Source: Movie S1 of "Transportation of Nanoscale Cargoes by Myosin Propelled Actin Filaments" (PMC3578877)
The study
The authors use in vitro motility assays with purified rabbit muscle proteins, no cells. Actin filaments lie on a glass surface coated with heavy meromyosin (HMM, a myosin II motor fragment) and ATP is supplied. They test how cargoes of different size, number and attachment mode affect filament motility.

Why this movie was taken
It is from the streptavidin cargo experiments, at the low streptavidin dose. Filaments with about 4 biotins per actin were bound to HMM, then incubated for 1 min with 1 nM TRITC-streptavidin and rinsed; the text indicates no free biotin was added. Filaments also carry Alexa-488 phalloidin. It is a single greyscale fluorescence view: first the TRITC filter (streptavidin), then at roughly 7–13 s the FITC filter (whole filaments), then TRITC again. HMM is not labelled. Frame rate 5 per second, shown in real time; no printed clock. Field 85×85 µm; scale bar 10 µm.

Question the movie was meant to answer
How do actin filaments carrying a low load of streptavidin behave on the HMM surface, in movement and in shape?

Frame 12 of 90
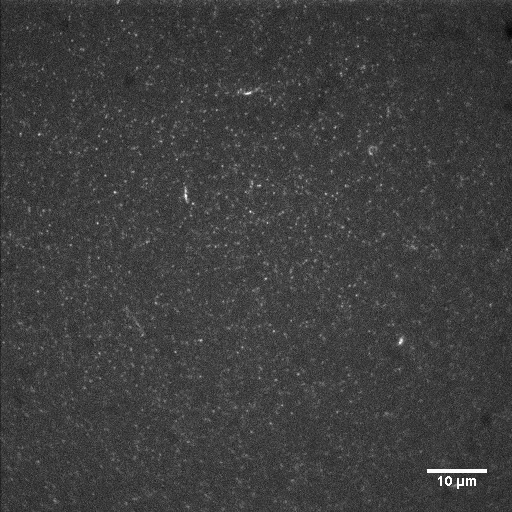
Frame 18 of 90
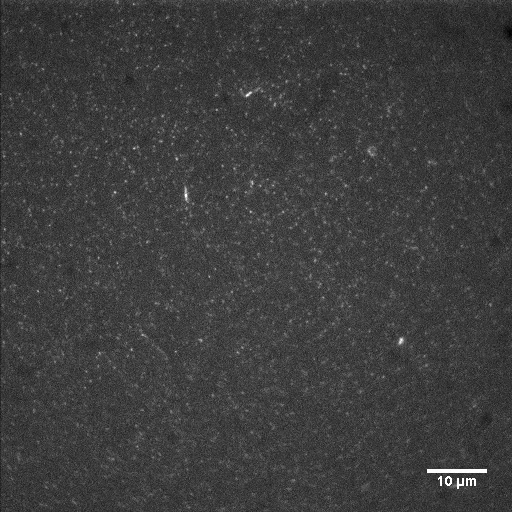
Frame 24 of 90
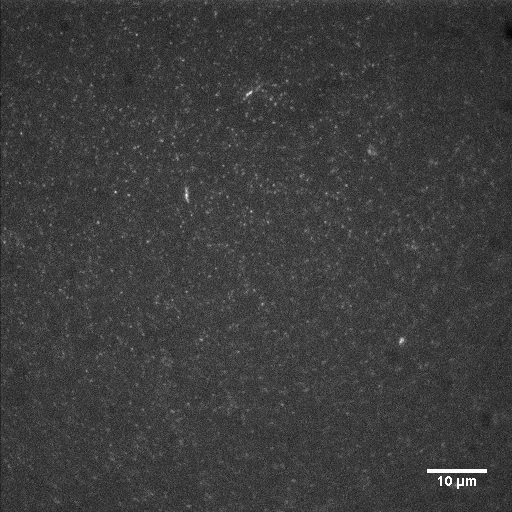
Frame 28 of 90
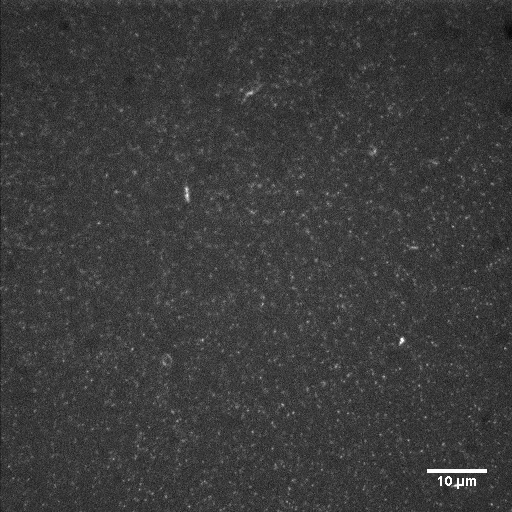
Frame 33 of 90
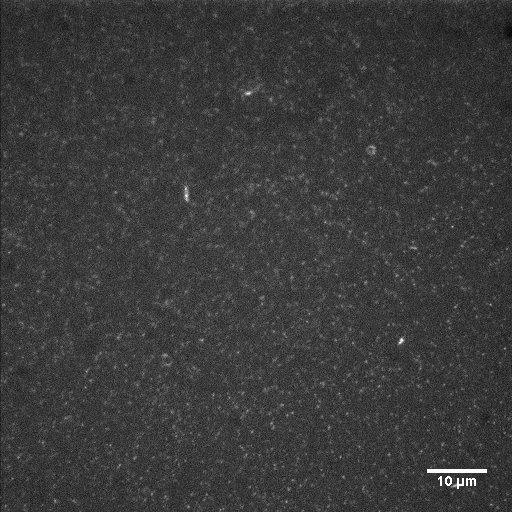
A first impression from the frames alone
A fast, lightly loaded filament closes into a ring about one filament length around. Seen: the dotted 5–6 µm filament slides at about 4–5 µm/s, its front turns sharply, its rear follows in, and a closed ring remains at the end of its path. FITC at frame 37 later shows a thin, even rim about 5 µm around. Established: actin is stiff enough that thermal bending alone would rarely close so small a circle. Inference: the leading tip was caught or diverted and then met the filament's own flank or tail, perhaps helped by a streptavidin clasp. The whole conversion from transport to trap is captured, but the cause is not labelled.

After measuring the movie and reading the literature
Gliding actin filament curls into a turning ring
In one recorded event, a muscle actin filament gliding over a motor-coated surface curled into a ring about one filament length around, and its bright spots then circled at close to gliding speed for about two seconds; the authors already point out the ring-making, but I did not find the turning in the parts of the paper I read.

What cannot be tested comes first. There is one closure, no streptavidin-free movie, and no two-colour frame at contact, so the cause of the curl and the role of streptavidin remain open.

The event itself is real. A faint, streptavidin-dotted filament glides in from the left at about 4.3-4.5 µm/s and can be followed without a break for 24 frames. No ring lies at the end of its path before frame 17; by frame 28 the ring signal is far above anything at random places. From about frame 18 the front makes little headway while the rear still arrives at 3.6 µm/s. Under the actin filter the ring measures 5.1 µm around, close to the filament's length, and is dimmer per micrometre than four other filaments and the second ring, as one turn of one filament should be. The contact falls in slightly defocused frames, so whether a snag, a chance turn or self-contact began it cannot be read.

'From transport to trap' needs narrowing. For about two seconds the bright pattern on the closed ring circulates at 48 degrees per frame, about 3.4 µm/s along the rim (p=0.001). The rate survives dropping any frame, and synthetic spots returned the right rate in 40 of 40 still and 34 of 40 turning cases. It depends on a correct ring centre, slows in the second half, and two of ten single steps are ambiguous. In frames 74-83 the pattern nearly stands still; a later restart is not significant. The second ring in the field turns the other way in 5 of 5 windows, once its small wander is followed. The one ring in Movie S2 does not turn and later opens. So 2 of 2 rings here circulate, but no general rule follows.

The best explanation is self-spooling: motors push a filament whose front has been turned until it meets itself, and biotin-streptavidin links may then hold it. The ring in S2, where free biotin was present, weakens the clasp without excluding it.

The paper already reports the main event. Its text describes self-assembling spools stabilized by intrafilament links, the legend says that two filaments self-organize into spools, and Fig. 1A shows one; Fig. S1 is only a schematic. I found no spool rotation in the passages read; quantum-dot filaments do rotate. Rotating actin rings with fascin on muscle myosin are cited in PMC12867714. What is left is a small kinetic detail.

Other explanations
1) Front pinned, rotating about the pin (as the paper argues for S4). For: front slows near frame 18. Against: a continuous rim with its pattern circulating at 0.8 µm radius. About 20% as the lasting state; not excluded as trigger (defocused frames).
2) Chance curling with no streptavidin role. For: ring in S2 with biotin block; motors can bend actin. Against: skeletal myosin II tracks average 0.47 ± 8.8°/µm (PMC12867714), while this ring needs about 71°/µm for seconds. About 20%.
3) Pre-existing ring or another filament. Against: no ring before frame 17, continuous kymograph. Under 5%.
4) Rotation is noise or aliasing. Against: p=0.001; three stationary objects best fit near zero (coherence at zero 0.77-0.98); synthetic spots on the real background returned 0 in 40 of 40 and -48 in 34 of 40; the second ring turns the other way. The alias (+312°/frame) would mean about 22 µm/s. For: centre-dependent, two ambiguous steps, two-spot pattern. About 7%.

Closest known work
Nearest: PMC3578877 (opened, the source): same event, same movie, same streptavidin explanation. Left over: timing, perimeter, and circulation of the closed ring.
PMC12867714 (opened in passages): actin chiral rings on Chara myosin XI rotate persistently, clockwise; it also cites fascin plus skeletal myosin II giving rotating actin rings in both senses. Same: rotating actin rings on motors. Differs: hundreds of filaments, dense actin, fascin or chiral motor. The primary fascin papers were not opened.
PMC12056559 (opened in passages): simulated end-pinned actin spirals and rotates. Same: motor-driven curling of one filament. Differs: permanent pin, no clasp, simulation.
PMC3413815 (opened in passages): review listing the microtubule nanospool paper (Hess 2005); that paper was not opened.

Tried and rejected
Second ring as another closure: rejected, already a ring at frame 1; first crop of it was mislocated. Multi-turn spool for the new ring: not favoured, low brightness. Automatic size fit of the second ring first locked onto its rim; redone, perimeter 3.7 µm. With fixed centre (370,150) its rotation failed in 2 of 5 windows; with window-specific centres it returned 48-59°/frame and passed the null in 5 of 5, weakest in frames 12-23 (0.45 against 0.41). First FITC ring script failed on a crop error. Restart at frames 85-90: not significant. Brightness jump at frame 26 as a binding event: rejected, refocus. FITC rim shape does not visibly turn while saturated, so continuous rotation through frames 38-66 is not shown.

